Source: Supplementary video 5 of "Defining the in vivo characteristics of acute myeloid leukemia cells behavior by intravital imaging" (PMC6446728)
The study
The authors image calvarium bone marrow of living mice carrying MLL-AF9-driven acute myeloid leukemia (AML), with Notch1-driven T-cell leukemia as comparison, to study leukemia cell behavior at different disease stages and under CXCR4 blockade.

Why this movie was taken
It follows AML cell clusters before and after intravenous AMD3100 (4 mg/kg), a CXCR4 antagonist. Red: AML cells; green: Flk1-GFP+ endothelial cells; blue: Cy5-dextran inside blood vessels. The first blue frame is copied throughout to correct for bleaching, so blue does not report change over time. Single view, maximum projections of 3D stacks. Title cards introduce sections: first early (seeding) disease without chemotherapy, then cells remaining after chemotherapy. Each stage was imaged every 3 min, for 90 min before and 180 min after AMD3100; playback 10 frames per second. Clock printed in frames. Scale not given.

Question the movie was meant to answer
What, if anything, happens to AML cells and their clusters after CXCR4 blockade, at each disease stage?

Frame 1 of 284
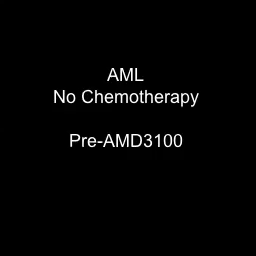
The system is the marrow of the mouse skull cap, where MLL-AF9 leukemia cells are seeding a tissue threaded by thin-walled sinusoids and arterioles. Flk1-GFP will mark the endothelial cells lining these vessels, and Cy5-dextran their lumens, though the dextran pattern is a fixed reference and cannot report flow or leakage over time. In normal marrow, stromal cells, especially perivascular CXCL12-abundant reticular cells, together with endothelium, secrete CXCL12. Its receptor CXCR4, a Gi-coupled receptor on blood-forming and many leukemic cells, drives chemotaxis and strengthens integrin attachment to VCAM-1 and matrix, helping hold cells in place. AMD3100 occupies CXCR4 and blocks that signal; in other work it releases normal progenitors into blood within about an hour or a few hours.

The experiment asks whether AML clusters depend on this tether. If they do, cells might round up, move, disperse or enter vessels after the drug; if integrins, cell-cell contacts or other niche signals suffice, clusters should persist. The 90 minutes before injection give each field its own baseline of migration and division.

The card places us in that baseline, untreated by chemotherapy and before AMD3100, so CXCR4 signalling is presumably intact. No cells are visible yet, so their behavior remains unknown.

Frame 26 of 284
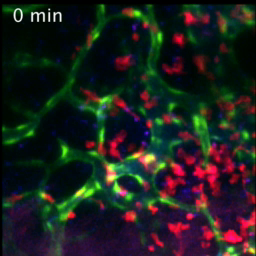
The leukemia has colonised this marrow unevenly before any drug. AML cells pack one vessel-bordered space and its surroundings, while neighbouring spaces hold only a few cells or none. Such patchiness would follow if a few seeding cells divided and their daughters stayed close, though gathering by migration or a locally favourable niche would also fit, and one time point cannot separate these.

Flk1-GFP endothelium forms a branching network, wide and sinusoid-like near the dense cluster, and AML cells lie both along the vessel walls and in the tissue between them. Where AML and endothelial signals overlap, cells may hug the wall, sit inside the lumen or simply lie above it, because the projection flattens depth. Cells away from vessels show that direct endothelial contact is not required for residence at this moment.

Many AML cells are irregular, and one trails a long, thin extension, suggesting active protrusion and probably crawling. This is the 0 min baseline, so movement is still untested.

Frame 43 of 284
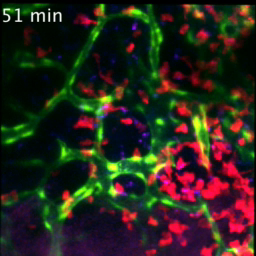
AML cells are crawling vigorously through the marrow before any drug, confirming the motility their shapes suggested. Against an endothelial network that keeps its layout, cells change shape and position between time points. The group in the central vessel-bordered space has already scattered by about 21 min; one or a few cells remain there through 51 min, while other cells now occupy previously empty tissue on the far side of the vessels. This probably reflects actin-driven, amoeboid migration with brief adhesions, but individual paths and vessel crossings are not resolved.

The dense cluster persists although its internal arrangement keeps changing, so its cells are not locked together. Local retention, or arrivals balancing departures, could maintain it, which weakens the idea that daughters simply stay put. The cluster looks fuller by 51 min; 51 minutes is short for proliferation to add many cells, so gathering from nearby or deeper marrow is likelier, though the opening images are dimmer overall and exaggerate the gain.

With CXCR4 presumably active, residence here is compatible with movement: AMD3100 must be judged against this restless baseline.

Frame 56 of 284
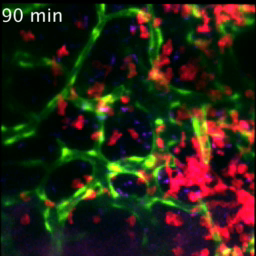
Before CXCR4 blockade, AML clusters are loosening and reforming within tens of minutes. Around 69 min the cells beside the tapering vessel lie in separate clumps with gaps between them. From 78 to 90 min they close up into a compact mass at that vessel's end, while the tissue just beyond it becomes sparser. A second dense group gathers in the far upper corner. Local thickening beside local clearing fits migration and regrouping better than division, although movement in depth could make projected cells merge.

What draws them together is not shown. Cell-cell adhesion, local chemoattractants (perhaps including CXCL12) or confinement between vessels could each contribute.

The central vessel-bordered space never empties: a few cells come and go, with more around 60-75 min and fewer again at 90 min. The endothelial layout holds throughout. With the 90 min baseline complete, neither a cluster's dispersal nor its compaction alone would demonstrate a drug effect.

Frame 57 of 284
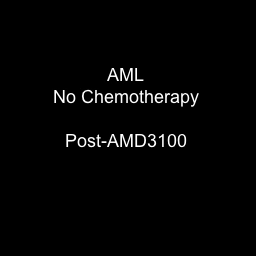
The same untreated early-disease marrow now passes from baseline to CXCR4 blockade, but the card shows no cells, so no response can be read yet. AMD3100 is a small molecule that arrives by blood and should pass quickly through the leaky sinusoids to reach AML cells in the tissue. By occupying CXCR4 it would block CXCL12-driven Gi signalling, weakening both directional guidance and the chemokine's boost to integrin adhesion. It does not block integrins, other chemokine receptors or the actin machinery, so crawling could continue without CXCR4 input.

In mobilisation studies the drug acts within an hour or so and then wanes as it is cleared, so an effect could be transient within the 180 min window. Given the restless baseline, convincing evidence would be a sustained, field-wide loss of cells or a clear change in motility. Continued regrouping would argue that other cues suffice.

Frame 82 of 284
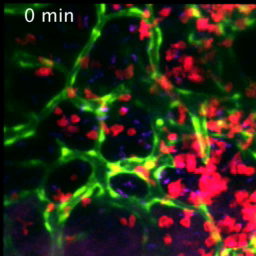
The AML clusters are still in place as the post-AMD3100 recording begins, so the injection has caused no immediate, field-wide release. A compact mass still sits at the end of the tapering vessel, with dense groups around it and in the far upper corner, while smaller groups and single cells occupy the more sparsely colonised spaces. Cell shapes remain mixed, some rounded and others irregular or branched, so the population has not uniformly rounded up as it might after a general loss of adhesion.

This says little yet about dependence on CXCR4. The clock restarts at 0 min without showing the delay since injection, and even a fully blocked receptor would leave integrins and cell-cell contacts able to hold cells for some time. Cells overlapping Flk1-GFP endothelium cannot be read as entering blood from one flattened image. This is best treated as the reference from which sustained dispersal, or its absence, must be judged.

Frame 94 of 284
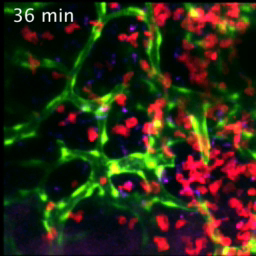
AML cells keep crawling and regrouping after AMD3100, so their motility does not appear to need intact CXCR4 signalling, assuming the drug has reached and blocked the receptor here. They move no faster than before it: in the sparsely colonised part of the field, cell positions overlap slightly more from one image to the next than at baseline in the first 15 min, then return close to the baseline range by 30-36 min. Disturbance from the injection could slow them as well as the drug.

The compact mass at the tapering vessel's end starts loosening within 6 min and opens into an arc by 12 min. It partly regathers around 24 min, then becomes a looser, branching group by 36 min. Weakened chemokine-supported adhesion could contribute, but clusters loosened and reformed on this timescale before the drug too.

The cells are redistributing rather than draining from the marrow. A column thickens along the endothelium beside the central space, cells appear in the previously empty small vessel-bordered space, and the far upper group becomes denser. Local integrin contacts, other attractants or simple confinement could sustain this. Some cells may enter blood while others replace them, but no entry into a vessel is resolved.

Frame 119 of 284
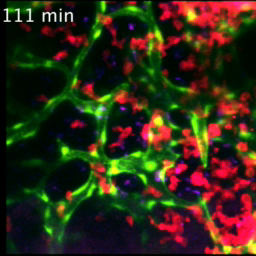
AML cells remain in the marrow and keep regrouping through 111 min, so the field-wide release that would suggest strong dependence on CXCR4 has not occurred. The mass at the tapering vessel's end is compact at 48 min, spreads toward the neighbouring curved endothelium by 75 min, gathers into a column around 99 min and then breaks into separate clumps. In the central space, a group assembles by 48 min, presses against its far border by 60 min and thins by 75 min.

The field holds about the same labelled area throughout because local losses are offset elsewhere: the far upper corner group becomes denser by roughly a quarter or more, the lower corner thins until about 81 min and then refills, and cells collect below the lower vessel. Such turnover points to crawling with short-lived contacts, probably sustained by integrins, cell-cell adhesion or other attractants. Division could add a few cells, and a depth shift could exaggerate the thickening.

This interval should cover much of the drug's usual mobilising period, strengthening the case that CXCR4 is dispensable for local retention here. Receptor blockade was not measured, however, and balanced exit and entry would remain hidden.

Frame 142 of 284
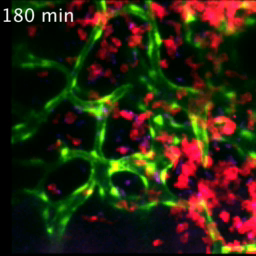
AML cells end the 180 min recording still abundant and regrouping, so in early disease AMD3100 produces no sustained, field-wide clearance from this marrow. The clump over the central vessel's border breaks up by about 147 min. Cells instead mass between the tapering vessel's end and the lower vessel junction from 135 min, briefly linking the two groups before separating again, while tissue below the lower vessel thins. This exchange between spaces resembles the baseline. AML-labelled area dips by about a quarter from its 72 min peak to 153 min, then partly recovers; the endothelial signal dims slightly too, so a modest release cannot be separated from fading or depth change.

The authors' arrow follows one AML cell through seven consecutive images, from 135 to 153 min. It first lies in the large upper space against the sinusoid wall, is stretched over that wall at 138 min, then appears progressively farther along the sinusoid as a fainter spot, advancing roughly one cell diameter per image until it is lost among cells at the junction. This probably shows a cell entering the vessel and crawling along it rather than being swept by flow, but flattened depth cannot prove that it crossed the endothelium. Occasional exit can coexist with local retention through integrins or other cues; receptor blockade was still not measured.

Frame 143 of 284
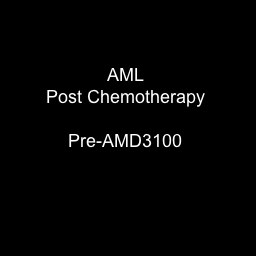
The question now shifts to AML cells that have survived chemotherapy, in a new baseline before AMD3100; the card shows no cells, so their number, motility and clustering are still unknown. Cytotoxic drugs kill mainly cycling cells, so survivors may be enriched for slowly dividing, drug-tolerant or niche-protected cells, though some may simply have received less drug.

The niche probably differs too. In other work, chemotherapy injures sinusoidal endothelium and empties marrow, and marrow damage can raise CXCL12, while some leukemias raise surface CXCR4 after treatment. Survivors could therefore lean harder on the CXCR4 tether than the early-disease cells, which stayed and kept regrouping under AMD3100. Equally, integrins or other cues could hold them.

Because this is a different disease stage, these cells need their own 90 min baseline: fewer or more dispersed cells here would reflect treatment or disease history, not CXCR4 blockade.

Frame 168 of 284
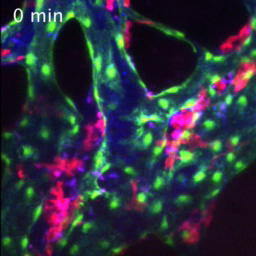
AML cells have survived chemotherapy here as patchy groups. One ragged mass and several smaller patches occupy the marrow on one side of a broad vessel, and a chain of cells lines the opposite side, leaving wide stretches between them nearly empty. Survivors near one another could be regrowing from a few resistant cells, gathered by migration or sheltered by local niche signals. Several cells are branched or stretched, and thin processes run between endothelial cells, which suggests motility, but this 0 min image cannot show it.

Flk1-GFP endothelium forms broad sheets studded with bright cell bodies around smooth, empty spaces, unlike the finer network in the early-disease field. Dilated, remodelled sinusoids after treatment could explain this, as could a different marrow region; the gaps may be bone or fat.

Some AML signal coincides with dextran-bright spots. This may be depth overlap, or phagocytes holding dextran and AML debris, so not every labelled object is necessarily a live leukemia cell.

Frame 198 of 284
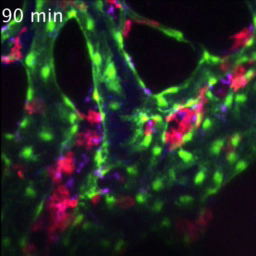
AML cells that survived chemotherapy are still crawling, yet most of their clusters hold the same territories through this 90 min baseline. Beside the broad vessel, the mass sends a tail of cells over the neighbouring endothelial sheet from about 9 min and sheds a cell or two beyond it around 30 min. It draws the tail in after 60 min, extends another at 72-84 min and ends compact against curved endothelium. The group on the opposite side breaks into clumps and rejoins without leaving, so its members rearrange rather than stay locked together.

Between clusters, isolated AML cells can be followed from image to image as they change shape, advancing about half a cell diameter or less in 3 min. One occupies a small endothelium-bordered space at 30 min, and that space is largely empty again by 45 min. This slow, continuous progress fits amoeboid crawling with brief adhesions. AML signal overlaps the intervening endothelium at 60-75 min, but the projection cannot show a crossing.

Local cues, perhaps CXCL12, integrin ligands or cell-cell contacts, probably keep recapturing motile cells. Fading of the far lower patch is weak evidence for loss, because nearby endothelium dims too, suggesting a depth shift.

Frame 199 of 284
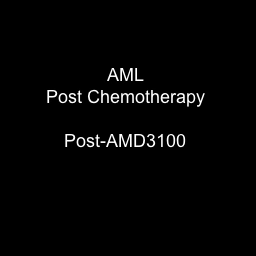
The chemotherapy survivors now move from baseline to CXCR4 blockade, but the card shows no cells, so their response is still unknown. They enter this phase at 90 min as a compact mass against curved endothelium and a broken chain of clumps across the broad vessel, with isolated cells between.

Because these clusters held their territories better than the early-disease ones, this field may be a more sensitive test of the tether. If CXCL12 sensing is what recaptures the crawling cells, blockade should let the mass and chain fray without regathering, with more strays or fewer cells overall. If integrins, cell-cell contacts or confinement between vessels and the empty spaces suffice, both groups should persist while their members keep rearranging.

The chemotherapy-altered vessels could also change drug delivery or cell exit, so any difference from early disease need not lie in the AML cells themselves.

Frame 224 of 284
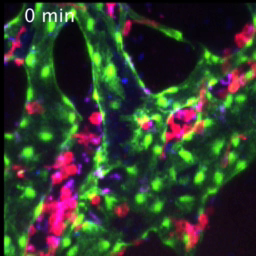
The chemotherapy survivors are still held in groups as the post-AMD3100 recording opens, so the drug has caused no immediate, wholesale release. AML cells fill a pocket enclosed by curved endothelium and pack a long corridor between endothelial walls across the broad vessel. Other groups occupy the upper margin and the far lower edge, where a clear patch supports the earlier suspicion that its fading was a depth shift, although cells could also have returned.

The corridor lacks the faint, continuous dextran of the neighbouring vessel and holds only bright dextran spots, probably in phagocytes. It is therefore more likely marrow tissue than a lumen, which would make its AML cells retained residents.

Some AML cells are rounded, including two isolated beyond the corridor, while others are branched or stretched, so adhesion and protrusion have not been lost uniformly. The delay since injection is not shown; this is the reference for later fraying or regathering.

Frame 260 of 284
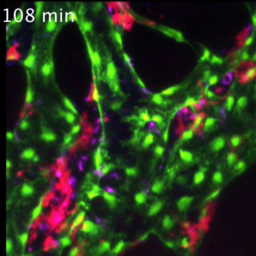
Chemotherapy survivors keep most of their clusters through 108 min after AMD3100, but single AML cells now travel rapidly over the sinusoids, which probably reports entry of a few cells into blood. For about 30 min the groups rearrange less than at baseline. From 42-45 min, whole cells repeatedly appear at a site for one image only, an event that the same criterion did not find among well-separated cells before the drug. The cell arrowed at 48, 51 and 54 min crosses the endothelial sheet in nearly equal, straight steps of almost three cell diameters per image, several times faster than the baseline crawlers. Other cells appear at the corridor's border at 72 and 90 min and move away along the neighbouring vessel in widening steps. Directed lumenal transport explains this better than crawling, although flattened depth hides the crossing itself.

Release is selective. Corridor clumps stretch into a gapped chain by 72-90 min, then close into a continuous column by 108 min, so other cues, probably integrins, cell-cell contacts or confinement, can hold them. The pocket sends a tail along the endothelium at 54 min, then thins to about half its labelled area by 108 min, through departure, turnover or a depth shift. Meanwhile the upper-margin group grows from 72 min, too fast for division alone. The larger isolated rounded cell beyond the corridor puts out processes and crawls away around 30-36 min, so it had not lost motility.

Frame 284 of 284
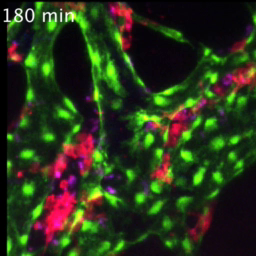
The chemotherapy survivors finish the 180 min recording abundant and still regrouping, so AMD3100 causes no sustained clearance here, even though occasional cells keep leaving the groups. AML-labelled area falls by about a fifth over the whole recording, no more than in the drug-free baseline. The pocket only partly refills by 120-132 min. By 168-180 min its cells stream out as a chain along the endothelium, a spread like the tails seen before the drug. The corridor column gaps around 132 min, packs densely at 168 min and then parts into two clumps; the upper-margin group stretches along its vessel wall.

The arrowed AML cell lies over the sheet at 138 min, is drawn into a broken streak at 141 min and sits farther along the same line at 144 min. Another row of spots crosses the sheet at 150 min and is gone by 153 min. A cell caught at several positions while the stack was scanned would look like this, so rapid travel in the sinusoid is likely; fragments of a dying cell are the alternative. A further cell runs along the vessel beside the corridor at 156-162 min.

Across both stages, crawling and clustering outlast CXCR4 antagonist treatment, probably through integrins, cell-cell contacts or other cues, while a minority of cells probably reaches the blood. Receptor blockade was not measured, and the size of that release is unknown.

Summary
MLL-AF9 AML cells live in skull marrow among Flk1-GFP endothelium, where CXCL12-CXCR4 signalling is thought to support guidance and integrin adhesion. In early disease, AML cells crawled before any drug: the group in the central space scattered by about 21 min without ever emptying it, and clumps beside the tapering vessel closed into a compact mass by 78–90 min. After AMD3100 this mass repeatedly loosened and regathered, and AML cells remained abundant at 180 min. Migration probably explains these shifts better than division, which is too slow.

Chemotherapy survivors occupied patchier groups that mostly held their territories through their own 90 min baseline. After AMD3100 they were quieter for about 30 min, then rearranged more. The corridor group thinned to a gapped chain at 72–90 min, closed by 108 min, packed densely at 168 min and then parted. The pocket thinned to about half by 108 min, partly refilled by 120–132 min and streamed out along endothelium by 168–180 min. From 42–45 min, single AML cells crossed the sinusoids several times faster than crawlers, probably carried in the lumen. Residence is therefore a changing balance of crawling, recapture and occasional exit.

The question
AML clusters persisted after AMD3100 at both stages, with no sustained clearance. The comparisons are frames 26–56 with 82–142 for early disease, and 168–198 with 224–284 after chemotherapy, where AML-labelled area fell no more after the drug than before it. What did change after chemotherapy is traffic over vessels: well-separated, cell-sized objects seen in one image only were absent from the 90 min baseline but occurred about 16 times in 180 min after the drug. The arrowed cell at 48–54 min moved almost three cell diameters per image in a straight line. In early disease, the arrow follows one cell from tissue to sinusoid wall and along it at 135–153 min; crowding prevents the same count there.

The movie answers partly. It argues against wholesale release and for a small, probably intravascular release. It shows neither the crossing itself, receptor blockade, a death marker nor an uninjected control, so the drug's role and the release's size remain uncertain.

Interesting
Clusters outlast the drug while single cells leave. Cells at cluster edges may depend on CXCR4 while those inside are held by neighbours or integrins. In another MLL-AF9 model, losing CXCR4 did not impair marrow homing and CXCL12 was dispensable for leukemia development, although CXCR4 signalling itself was essential (PMC8109054). Confidence is moderate for the traffic, low for the cause; image faster with live dextran and a vehicle injection, and block integrin α4.

Chemotherapy survivors held territories more faithfully than early-disease cells at baseline. They may adhere more strongly, or remodelled marrow may confine them. Confidence is low to moderate, with one field per stage; track cells in several mice, and transplant survivors into untreated marrow to separate cell from niche.

The post-chemotherapy upper-margin group grew along its vessel wall from 72 min and was elongated at 180 min. Recruitment to a local perivascular cue, or cells following one another, could explain this. Confidence in the growth is moderate, in the cause low; photoconvert neighbouring AML cells to trace arrivals, and map CXCL12 and VCAM-1.

